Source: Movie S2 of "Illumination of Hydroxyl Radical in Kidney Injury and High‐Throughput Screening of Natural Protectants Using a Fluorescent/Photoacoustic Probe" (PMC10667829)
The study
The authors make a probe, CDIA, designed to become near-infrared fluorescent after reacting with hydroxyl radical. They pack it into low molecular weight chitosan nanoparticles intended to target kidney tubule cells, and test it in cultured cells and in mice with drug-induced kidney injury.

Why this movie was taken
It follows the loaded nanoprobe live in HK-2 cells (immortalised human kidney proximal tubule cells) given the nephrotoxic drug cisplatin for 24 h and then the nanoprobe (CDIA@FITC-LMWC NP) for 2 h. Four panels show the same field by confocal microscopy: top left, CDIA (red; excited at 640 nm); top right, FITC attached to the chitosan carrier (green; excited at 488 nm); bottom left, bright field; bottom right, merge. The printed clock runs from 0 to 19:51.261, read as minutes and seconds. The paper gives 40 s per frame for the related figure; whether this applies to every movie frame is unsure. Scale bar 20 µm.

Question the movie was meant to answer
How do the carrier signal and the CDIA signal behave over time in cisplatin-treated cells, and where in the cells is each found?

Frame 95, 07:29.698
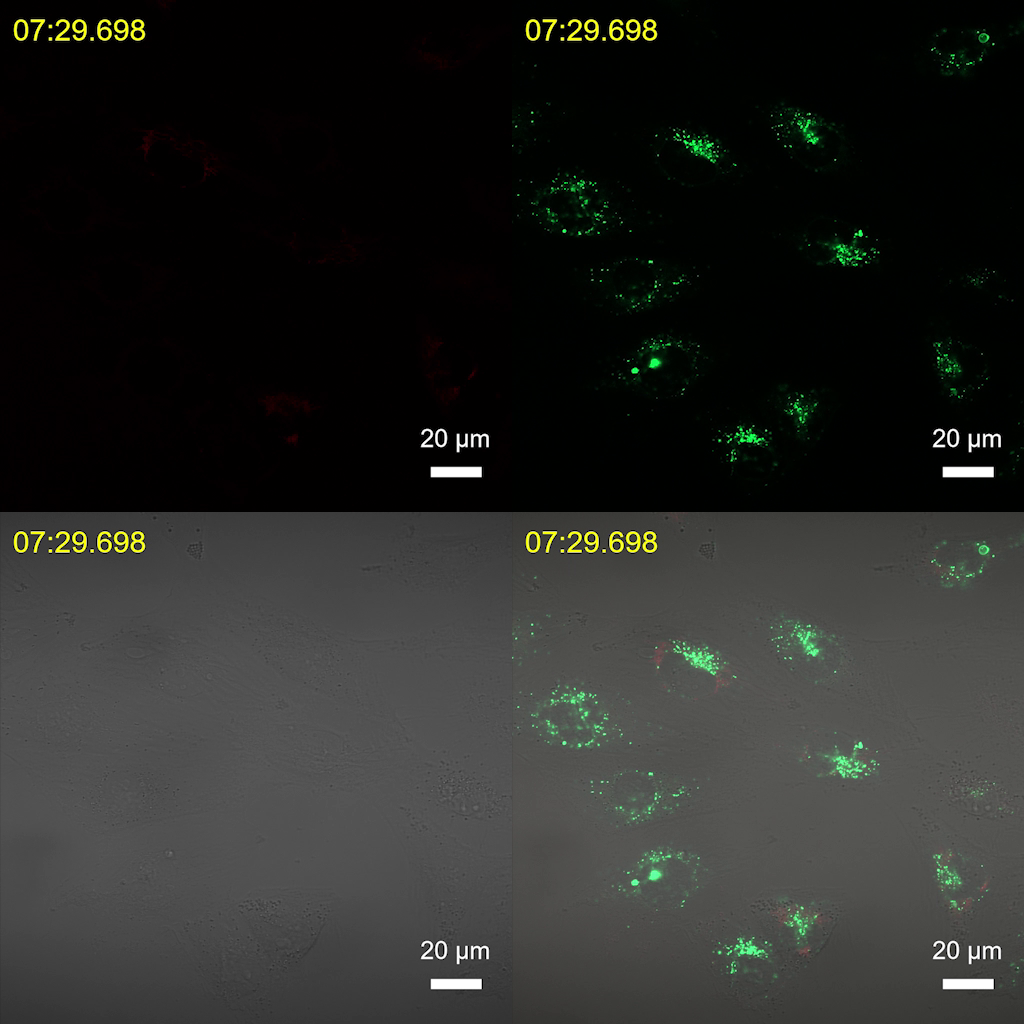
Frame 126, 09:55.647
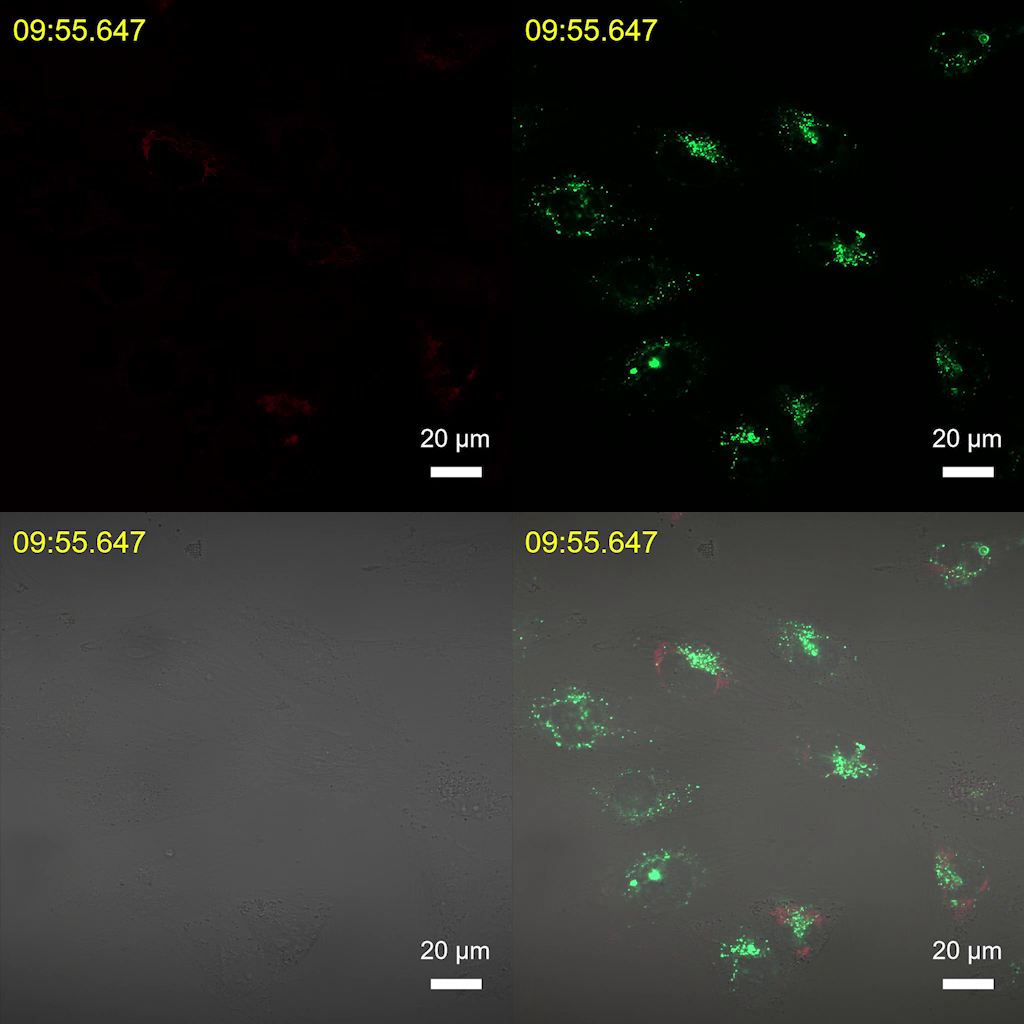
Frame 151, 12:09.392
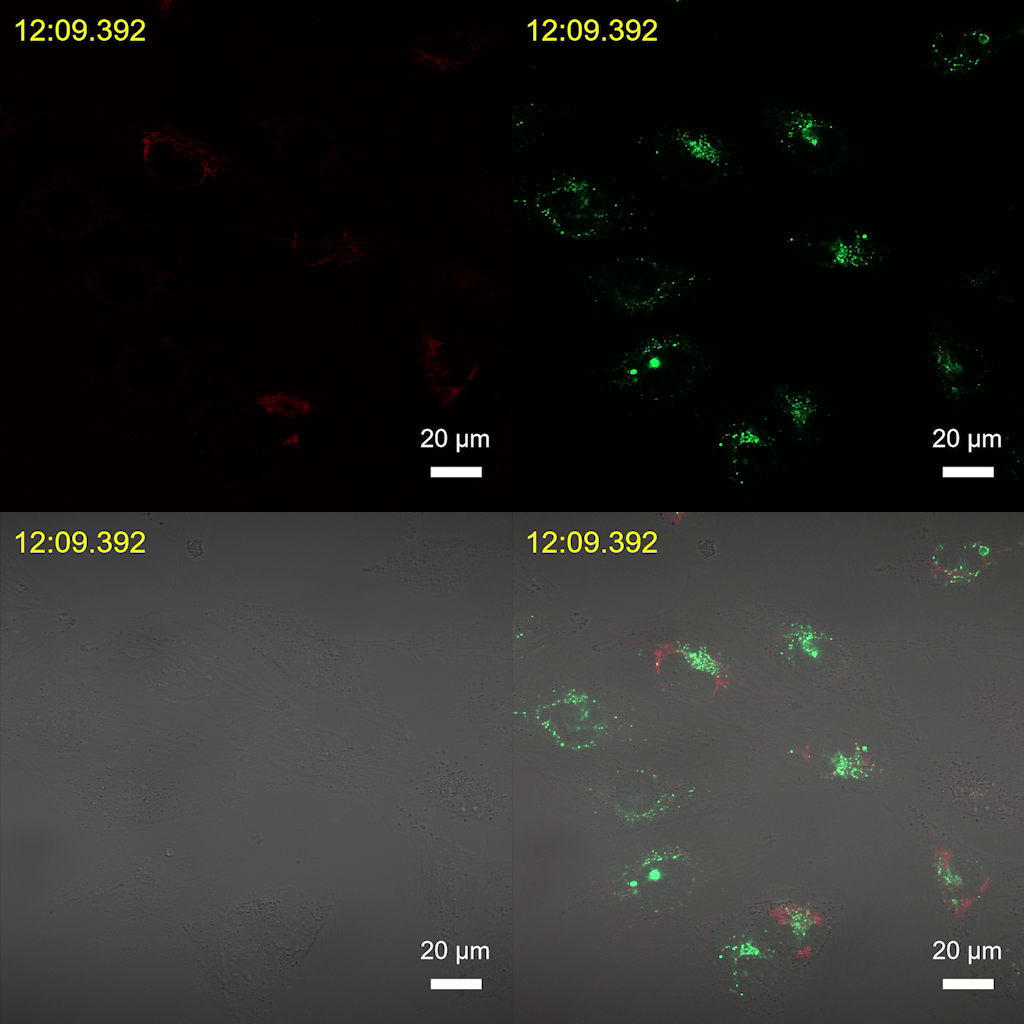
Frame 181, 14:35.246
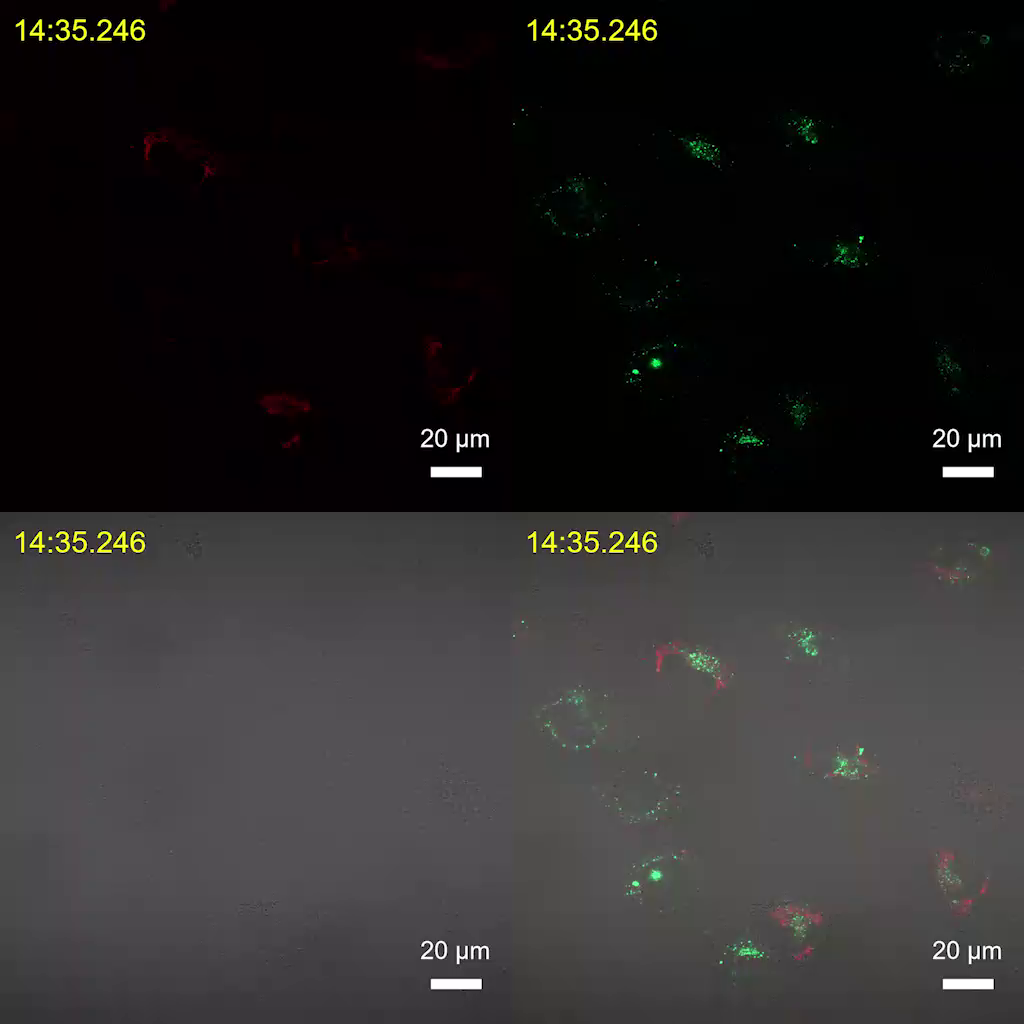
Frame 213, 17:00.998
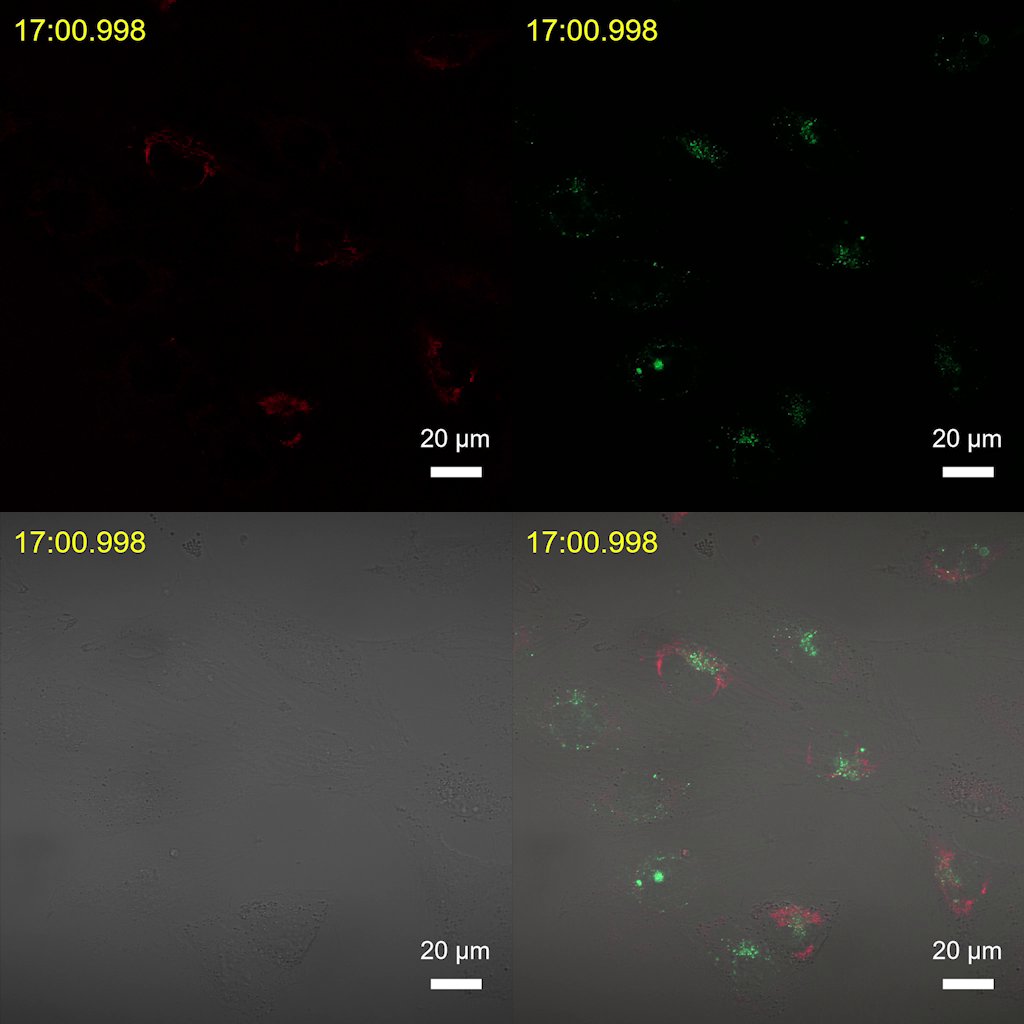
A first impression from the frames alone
CDIA rise and FITC loss are both delayed, overlap in time, and slow together. Seen: taking the levels in the notes, CDIA gains slowly before about 05:00, fastest between about 07:30 and 12:00, and flattens near 16:00. FITC holds for about eight minutes, falls fastest from 10:00 to 15:00, then slows. Known: simple bleaching under constant light is fastest at the start, and a simple first-order probe reaction gives its steepest rise at the start. Inference: one cell-wide change may drive both curves, for example antioxidant reserve running out under repeated scanning so that oxidants then activate CDIA and damage fluorescein, or a pH change in carrier vesicles that coincides with dye release. An independent CDIA plateau and late FITC bleaching could also coincide by chance. Display scaling and compression may distort the curve shapes.

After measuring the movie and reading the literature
Carrier glow fades late as probe glow rises
In one filmed field of cisplatin-treated kidney cells, all ten cells measured lost their green carrier glow much faster after about ten minutes than before, while the red radical probe had already been rising for minutes, and whether one cause drives both was not tested.

The tests that would show a cause (one laser at a time, fewer scans, a scavenger, a pH-insensitive dye) are not in the files and could not be run. The only available test, covariance between cells, was null with few cells. The claim kept is therefore about shape and order in one field.

The first reader saw the red radical probe CDIA rise and green carrier FITC fade, late and together. The late green loss holds: 10 of 10 fitted cells lose FITC at least five times faster at 10.5-16 min than early. A real plateau holds in only 6 of 10; A, B, D and F already decline, and a dim eleventh cell fades from about 3 min. Dim, never-saturated pixels break at 9.8 min and an exponential from scan 1 fits poorly. Hoechst in Movie 1 loses most at the start, so the movie format does not create the delay.

The red half needs correction. CDIA climbs nearly exponentially from the first minutes, reaches 59% of maximum by 10 min, peaks near 16 and declines slightly. Its midpoint precedes FITC's in 9 of 9 fitted cells, though one is unresolved and one marginal. Steepest changes differ by about 2-4 min, with red and merge panels disagreeing by nearly 2. The curves overlap and both slow by about 16-17.5 min.

One cause or two? The movie cannot say. Faint-CDIA cells lose FITC at similar times, and no clear diffuse green appears beyond a 6-8% early rise in dim pixels. I favour two overlapping ordinary processes, at about even odds. It is incomplete: self-quenching fits the break less well than a lag, and a shared slowdown suits a common cause too. An exhausted antioxidant reserve remains possible, since fluorescein shows such a lag in test-tube assays. A 2.8 px bright-field shift leaves focus change open.

The paper already plots CDIA's sigmoid for this field (Figure 3j), and Figure 3h shows green giving way to red in one more field, by eye. FITC loss is not plotted or discussed in what I read. The photoactivation control used already-bright free CDIA without FITC or 488 nm light. The nearest paper shows a different radical probe amplifying itself under 488 nm scanning while a lysosomal dye fades. What remains new is the late FITC break behind an accelerating CDIA rise. The useful residue is a caution about reading that rise, during repeated scanning, as drug-driven radical production alone.

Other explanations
Probabilities overlap because light may act in several.
1. One redox change: antioxidant reserve runs out, oxidants light CDIA and destroy fluorescein (about 0.20). For: ORAC fluorescein decays after an antioxidant lag; a lag fits here. Against: CDIA rises well before the break; no covariance shown (n=10); loss rate is not simply proportional to CDIA level (R2 0.965, unphysical offset); different compartments. Needed scavenger test absent.
2. Light-driven self-amplifying CDIA activation (about 0.30, can coexist). For: near-exponential early rise; a different OH probe does this under 488 nm scanning. Against: the paper claims no photoactivation, and Movie 1 shows no rise; but that control used already-bright free CDIA without FITC or 488 nm, so it does not test this. Single-laser test absent.
3. Vesicle pH change (about 0.10). FITC dims in acid (established). Alkalinisation or rupture should brighten or spread green; only a 6-8% rise in the dimmest bins at 2-4 min is seen, well before the break. pH-insensitive dye absent.
4. Simple bleaching from scan 1: rejected by field shape, though 4 of 10 cells, and cell L, do fade early.
5. Saturation or compression: saturation rejected in unsaturated and dim pixels. Compression distorts red, and some green, at keyframes, so exact onset is uncertain.
6. Focal drift: lateral fluorescence shift is at most 0.2 px and sharpness has no trend, but bright field shifts 2.8 px; axial movement not excluded.
7. Unlogged laser or gain change near 9.8 min: not excluded, though FITC midpoints spread over 2.5 min in 10 cells.

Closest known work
Nearest: PMC11789590 (opened): an OH-activated lysosomal probe whose product makes OH under light and activates more probe; signal rises under repeated 488 nm scanning, and co-stained LysoTracker fades to 17% in 1 h. Same: rising OH probe beside a fading lysosomal dye. Differs: other chemistry, no FITC carrier, no late break. What is left as new: only the late, non-exponential FITC break trailing an accelerating CDIA rise, in one field, cause unknown.
PMC10667829 (source, opened): sigmoid CDIA plotted for this field; FITC not plotted, no coupling proposed.
PMC9951910 (opened): fluorescein loss after an antioxidant lag, in vitro, radicals from heat; same curve logic, not cells.
PMC6271172 (opened): self-quenching and non-exponential bleaching in cells; no lag with a rising probe.
PMC4941396 (opened): fluorescein packed in nanoparticles is quenched and brightens on release; here green does not brighten clearly.
PMC8161535 (opened): cyanine mitochondrial dyes are phototoxic under imaging; no coupled curves.

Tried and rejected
Exponential FITC loss from scan 1; self-quench-then-bleach with and without offset (R2 0.969, 0.946); loss rate proportional to CDIA (its version with a constant did not converge, R2 0.909); saturation as cause of the plateau. Cell-by-cell coupling: not shown. Near/far comparison around CDIA-rich regions was unusable: far regions had 0-28 pixels; those few faded earlier than near ones in three of four cells by about 8 min. First per-cell CDIA onsets were distorted by keyframes and refitted. First Movie 1 run failed on memory, repeated; its CDIA fall to 0.67 uses pixels chosen on early brightness and is not relied on, but differs from the paper's flat areas in S27. Scan-count versus elapsed-time from Figure 3h was dropped: time labels and dose uncertain.

